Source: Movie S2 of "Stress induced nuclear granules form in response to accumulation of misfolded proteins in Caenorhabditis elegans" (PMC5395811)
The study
The authors expose the nematode C. elegans to environmental stress such as high salt and study how ubiquitin and the proteasome respond in germline cells and embryos.

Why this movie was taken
It is part of the time-lapse imaging of cell division in embryos. According to the caption, these embryos were soaked in 500 mM NaCl for 60 min before imaging; a companion movie shows embryos soaked in M9 buffer as the unstressed control. Embryos express GFP::Ub (green, GFP fused to ubiquitin) and mCh::H2B (red, mCherry-tagged histone, marking chromatin). Live confocal imaging, 63x objective, room temperature, single two-colour merged view. The methods give 30 frames 0.5 min apart (15 min) for this type of experiment; this file has 25 frames, so its exact timing is unsure. No clock, scale bar or treatment label is visible in the frames supplied, so the treatment rests on the caption and file number.

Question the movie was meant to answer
After the salt soak, do nuclei and chromatin in the embryo's cells change over the recording, does any cell progress through division, and where is the ubiquitin signal?

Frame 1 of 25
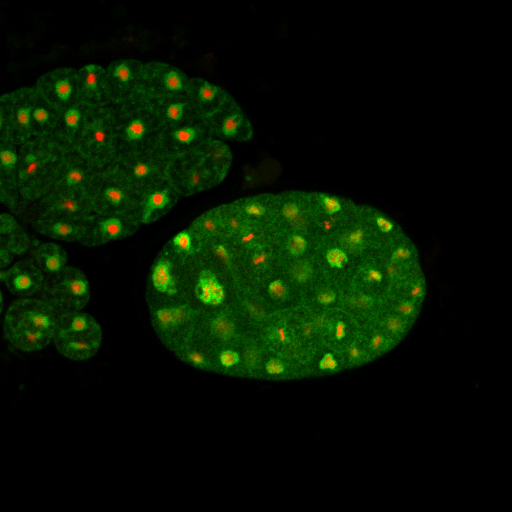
These are early, multicellular *C. elegans* embryos, whose blastomeres normally cycle fast: chromatin condenses, the nuclear envelope breaks down, chromosomes align and separate, and daughter nuclei re-form, often within tens of minutes. mCh::H2B reports chromatin, while GFP::Ub reports total ubiquitin, both free and attached to proteins, so its brightness alone does not measure proteasome activity. The experiment asks whether cells still run this cycle after an hour in high salt, which should draw water out of them, and where their ubiquitin resides.

Ubiquitin is concentrated in most nuclei over a weaker cytoplasmic pool. The more intact oval embryo holds mixed cell-cycle stages: several cells have bar-like chromatin resembling metaphase plates seen edge-on, most with only a faint ubiquitin haze, as expected once the envelope opens, though one bar sits in a snug ubiquitin-rich sleeve and may be a flattened, still-enclosed nucleus. One large nucleus contains clumped chromatin threads within abundant ubiquitin, suggesting prophase. In the neighbouring embryo, most chromatin sits as compact central masses inside ubiquitin-rich rims, while a few condensed masses lack a rim and look mitotic; cells bulge individually at the surface, and a nearby cluster of rounded cells looks similar. That could reflect osmotic shrinkage, but different age, damage or a lost eggshell could also explain it. A single frame cannot tell dividing plates from arrested ones; progression to anaphase would.

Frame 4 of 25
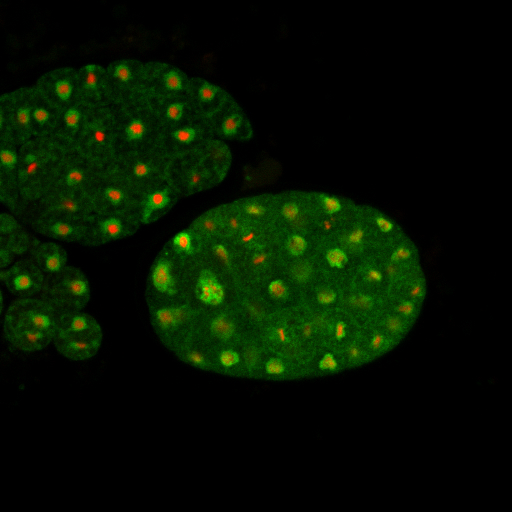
No blastomere visibly advances through the cell cycle over these three intervals, about 1.5 min if frames are 0.5 min apart. In the intact embryo, the chromatin plates keep their shape, angle and position without splitting into anaphase sets, and the large prophase-like nucleus keeps its clumped threads inside the ubiquitin-rich nucleoplasm, so its envelope probably still holds.

In unstressed early embryos, a formed plate usually separates within a minute or a few. Several plates standing still together therefore hint at a stall, but the interval is too short and its timing too uncertain to settle it. Water loss that crowds the cytoplasm and hinders spindle work is one possible cause; a checkpoint hold, or embryos that are already dying, would look the same.

Ubiquitin stays mainly nuclear, with no new foci or release into the cytoplasm; the slight overall dimming is probably bleaching. The neighbouring embryo's compact chromatin is equally static, so any shrinkage there had happened before imaging began.

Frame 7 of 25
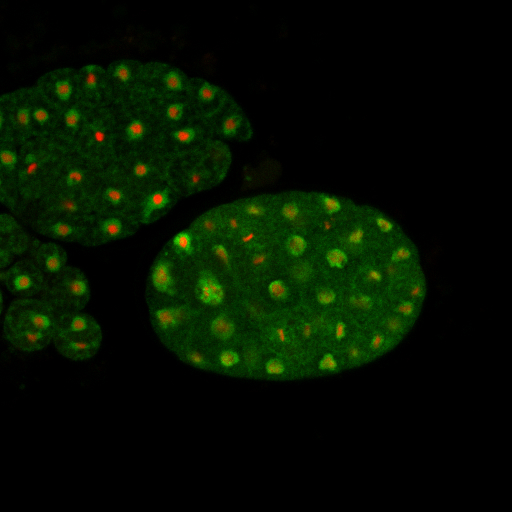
The blastomeres still show no division, now about 3 min since the start if the 0.5 min spacing holds. In the intact embryo the metaphase-like bars neither split nor move, the prophase-like nucleus neither opens its envelope nor gathers its threads into a plate, and the rounder interphase-like nuclei do not visibly condense. Its threads and one of the bars are blurring while other nuclei sharpen at the same rate, so the focal plane is slipping rather than chromatin decondensing.

A spindle checkpoint could hold the metaphase-like cells, but not the prophase-like one. Cells stalled on both sides of envelope breakdown would point to something broader, such as crowded, water-depleted cytoplasm, low energy, or death, though 3 min is short for judging prophase and shorter still for interphase. Plates normally also jostle as microtubules pull on them, so the lack of visible movement suggests spindle forces are weak or balanced.

Ubiquitin stays nuclear where nuclei persist. Around most bars it forms only a faint, grainy haze, probably nuclear ubiquitin dispersed after envelope breakdown, and it does not regather there, consistent with no daughter nuclei forming. The neighbouring embryo's compact chromatin keeps its arrangement too.

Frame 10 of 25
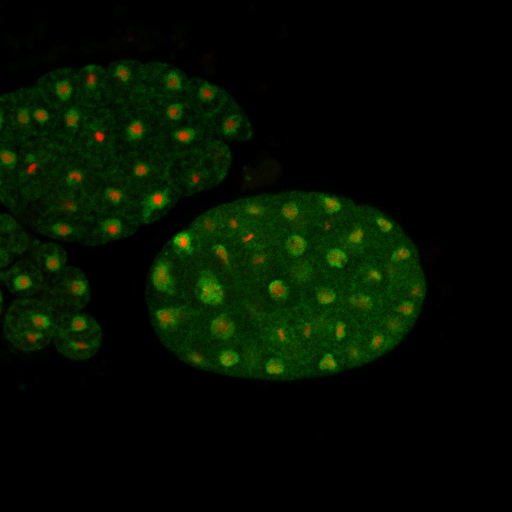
The blastomeres stay halted, about 4.5 min into the recording if frames are 0.5 min apart. In the intact embryo, the metaphase-like bars that remain in focus, at least two of them, are still single and in place. Another has blurred into a faint smear as the focal plane slips, so it cannot be followed, and the prophase-like nucleus has lost thread sharpness for the same reason, yet it keeps its ubiquitin-rich nucleoplasm and gathers no plate.

In the companion movie of an M9-soaked embryo, prophase chromatin reached a plate within a few frames, and plates split after about two or three. The bars here have already lasted ten, so the case for arrest is stronger, though it still depends on the timing and on comparing embryos of different age. At this many-celled stage interphase can last tens of minutes, so the stillness of interphase nuclei says little.

Nuclear ubiquitin does not visibly leak out, so envelopes probably remain closed or ubiquitin is held on chromatin, including as ubiquitinated histone. That argues against ongoing nuclear rupture but does not prove the cells alive. Anaphase needs ubiquitin-dependent destruction of securin and cyclin B; abundant ubiquitin alone does not show that this step is working.

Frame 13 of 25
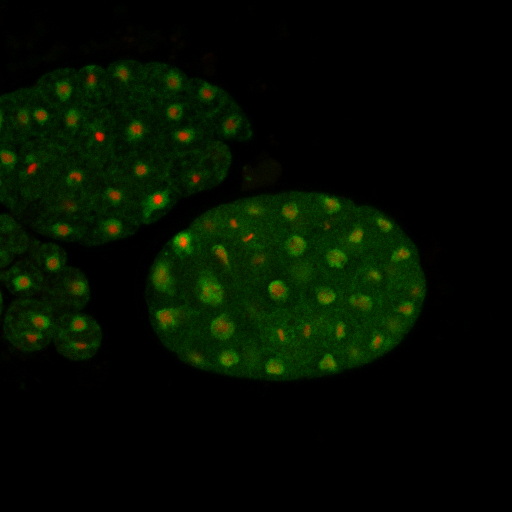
The blastomeres remain at a standstill, about 6 min in if the spacing is 0.5 min: no bar in focus splits, no envelope visibly opens or re-forms, and no new furrow divides a cell. Not every bar need be a metaphase plate. The intact embryo holds pairs of roughly parallel chromatin bars, about two bar-lengths apart, that could be sister sets in anaphase. Either way the conclusion holds, because the spacing within the pairs does not grow and no bar swells into a ubiquitin-filled daughter nucleus; in the M9 companion movie, sister sets move apart from one frame to the next and a furrow soon follows.

Nuclear shape also looks frozen. The teardrop, triangular and lobed nuclei do not round up, so there is no sign of swelling back if water loss deformed them; the teardrop and several rounder nuclei merely come into better focus as the prophase-like nucleus leaves it. In other work, oxygen-starved *C. elegans* embryos halt reversibly in interphase, prophase and metaphase, but not anaphase [PMC1343549]. If the bars are metaphase plates, this mixed arrest could be energy-limited suspension as well as crowding or death; if they are anaphase pairs, the match is poorer. Only recovery would separate suspension from death. Ubiquitin keeps its nuclear enrichment, without redistribution.

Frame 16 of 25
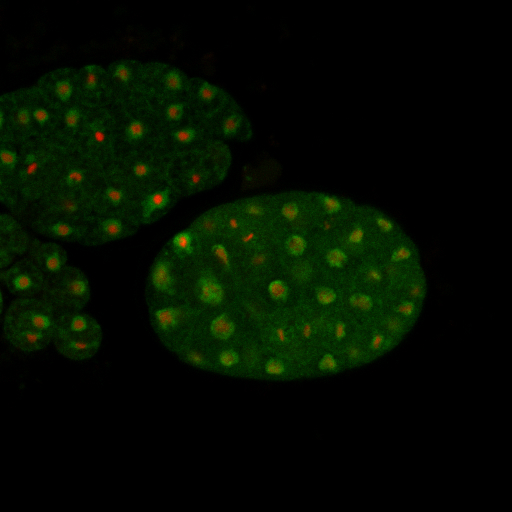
The blastomeres remain arrested, about 7.5 min in if the spacing is 0.5 min. The bars in focus neither separate nor decondense, and no cell starts a furrow. The prophase-like nucleus still holds its ubiquitin-rich nucleoplasm, but its threads are now too blurred to say how condensed they are. Since neighbouring nuclei sharpened as it faded, defocus explains this better than a return to interphase.

The chromatin layout bears on the oxygen-starvation comparison. In embryos after 30 min of anoxia, prophase chromosomes lie near the nuclear membrane, whereas interphase chromatin is condensed and moves to the periphery only with longer exposure [PMC1343549]. The prophase-like nucleus here had threads spread through its middle while it was sharp, which fits anoxia poorly, but the compact, roughly central masses in the neighbouring embryo do not exclude it. Hyperosmotic stress compacts chromatin in human cells, probably through crowding and raised ionic strength [PMC6973338], so that cause fits at least as well, though dying cells can also compact their chromatin. The intact embryo's looser chromatin suggests it was less affected, or was at a different stage.

Ubiquitin neither leaves the nuclei nor gathers into visible new foci, so its distribution looks as static as the chromatin.

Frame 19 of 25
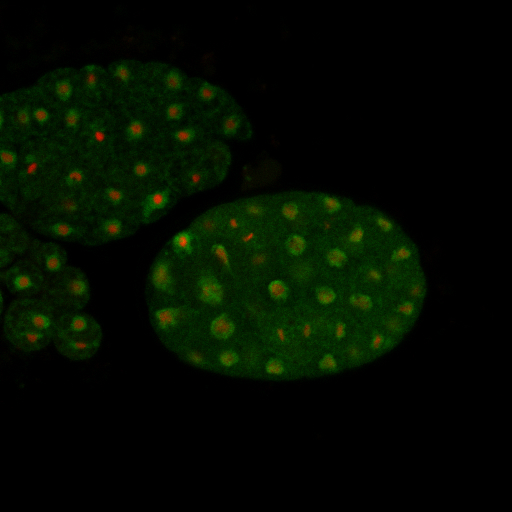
The blastomeres show no progress over this interval, about 9 min in if the spacing is 0.5 min. The bar-like chromatin sets in focus stay single and in place, the prophase-like nucleus stays rich in ubiquitin with its threads still blurred, and GFP::Ub remains nuclear, with no clear change beyond frame-to-frame noise.

The focused bars also stay tight. Chromosomes that lose their spindle while the cytoplasm is still fluid would be expected to drift or scatter, so either the spindle is held in place, or the cytoplasm has become too crowded and stiff for them to move. The teardrop nucleus likewise keeps its drawn-out tip, as if whatever deformed it is neither pulling further nor relaxing.

Nuclei do not shift relative to one another, so the cells show no detectable rearrangement either. In the M9 companion movie, cells visibly shift and change shape around each division. That suggests the standstill here reaches beyond the division machinery, but it still cannot separate reversible suspension from death.

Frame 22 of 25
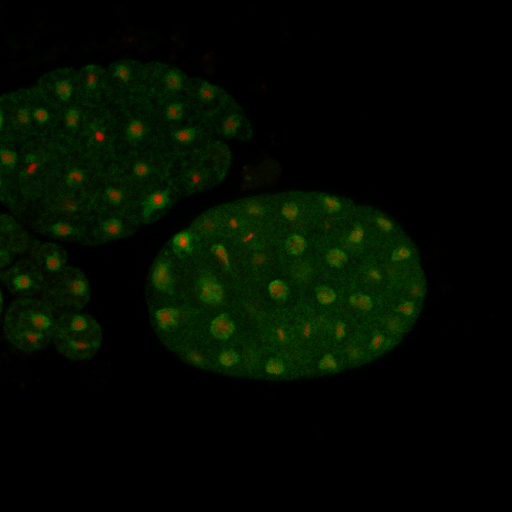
The blastomeres still make no visible progress about 10.5 min in, if frames are 0.5 min apart. The chromatin bars in focus stay unsplit, and the prophase-like nucleus stays rich in ubiquitin, without opening or forming a plate; its threads are barely resolved. The teardrop nucleus's tip looks a little fainter, but no more than general dimming could explain.

No interphase nucleus visibly condenses, but this is weak evidence for a block on mitotic entry. Unstressed embryos with this many cells typically have cycles of tens of minutes, and sister lineages divide in near-synchronous waves, so one optical plane could fall between waves. Mitosis itself is short: in other work unstressed young embryos pass through it in about 7 min [PMC1343549]. Cells already in prophase or metaphase at the start should therefore be finishing or done by now, and none that can be followed is.

Most bars keep only a haze of ubiquitin, about 1.3 to 1.5 times the nearby cytoplasm, while well-focused interphase nuclei reach roughly twice it or more. In human cells, removing ubiquitin from histone H2A is a prerequisite for a mitotic histone mark [PMC10998217], so envelope breakdown and deubiquitination may both contribute. This contrast fits cells caught in mitosis before filming, with neither ubiquitin state visibly changing since.

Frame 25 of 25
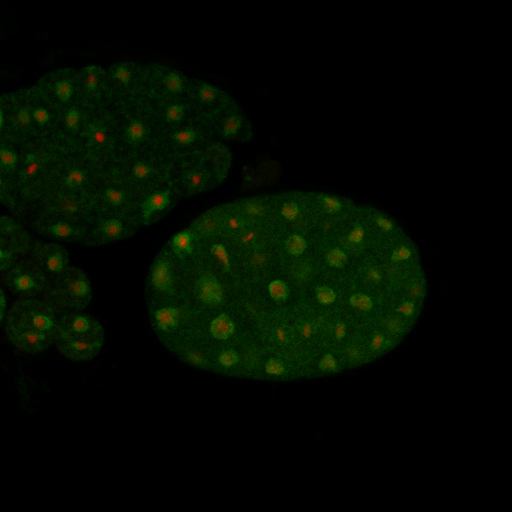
The blastomeres finish the recording as they began, about 12 min in total if frames are 0.5 min apart: the mitotic bars that stay in focus have not completed division, the prophase-like nucleus has blurred without visibly opening or forming a plate, and no new furrow or daughter nucleus has formed. The neighbouring embryo and the rounded cells beside it shift very slightly in the last two frames while their chromatin keeps its arrangement, so this looks like passive drift.

The strongest evidence for arrest is at least two bars in the intact embryo that stay single and fixed throughout. In the M9 companion movie a cell goes from prophase through anaphase to a deep furrow in fewer frames than this.

Ubiquitin stays enriched in nuclei and weaker around most bars, beneath gradual dimming to about half, probably bleaching. Steady localization does not show that ubiquitin turnover has stopped. Crowding by water loss, perhaps with energy shortage, is a plausible cause. The M9 embryo supports a role for salt, though it is a single, younger embryo, and washout would be needed to separate suspension from death.

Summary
Early *C. elegans* blastomeres cycle by condensing chromatin, opening the nuclear envelope, separating chromosomes and rebuilding nuclei. Destruction of ubiquitinated securin and cyclin B drives anaphase. In these embryos, reportedly salt-soaked, mCh::H2B showed mixed states at frame 1: interphase-like nuclei, a large prophase-like nucleus and metaphase-like bars, some of which could be anaphase pairs. Over 25 frames, about 12 min if spacing is 0.5 min, no cell visibly separated chromosomes, rebuilt nuclei or formed a furrow. GFP::Ub stayed enriched in nuclei and weaker around most bars, while both signals fell to about half, probably by bleaching.

The prophase-like nucleus's threads blurred steadily and some bars faded, while the teardrop nucleus, other nuclei and other bars sharpened in step. Slow focal drift, mostly in the first half, accounts for nearly all of this, so not every mitotic cell can be followed to the end. The strongest evidence is at least two bars in the intact embryo that stayed single and in place throughout; possible sister pairs did not move apart either. Water loss and crowding probably contribute; energy shortage or death remain possible.

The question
The movie answers most of it. No division is visible, and nuclei and chromatin show no clear biological change; frames 1, 7, 13, 19 and 25 show the same arrangement, including persistent metaphase-like bars. Ubiquitin is mainly nuclear with a weaker cytoplasmic pool, forms rims around compact chromatin in the neighbouring embryo, and is only a haze around most bars. This supports arrest of at least some mitotic cells. In the M9 companion movie, plates split after about two or three frames and a full division, captioned as within 5 min, is seen, so the contrast points to salt. That embryo is single and younger, however, and the timing here is uncertain. The interphase nuclei cannot establish a block, because their cycles may outlast the recording, and a single optical plane without washout cannot separate reversible suspension from death.

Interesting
First, the neighbouring embryo has compact, mostly central chromatin and bulging cells, while the intact embryo's chromatin is looser. In other work a lipid-rich permeability barrier inside the eggshell keeps water in and small molecules out [PMC5603424]; salt may have entered one embryo more readily through a weaker barrier, though age or damage could explain it. The difference is clear; its cause is uncertain. Staged embryos with a permeability dye, filmed during soaking and washout, would test it.

Second, most bars lack the strong ubiquitin enrichment of interphase nuclei, but one sits in a ubiquitin-rich sleeve and may still be enclosed. Envelope breakdown and mitotic histone deubiquitination could both contribute to the contrast. I am fairly sure of the contrast, less of the mechanism. An envelope marker, ubiquitinated-histone staining and conjugation-defective GFP::Ub would separate them.

Third, a small ubiquitin-rich spot sits beside a condensed chromatin bar in the neighbouring embryo from frame 1 to 25, and a similar one lies beside chromatin in a rounded cell. It could be a nuclear remnant, a ubiquitin-rich aggregate or a spindle-pole structure. In salt-stressed mammalian cells, proteasomes and ubiquitin chains gather in nuclear foci [PMC8467775], but these spots lie beside the chromatin, and no new ones visibly form. Their persistence is clear, their identity a guess. Z-stacks with lamin, centrosome and proteasome markers would identify them, and photobleaching would show whether their ubiquitin exchanges.

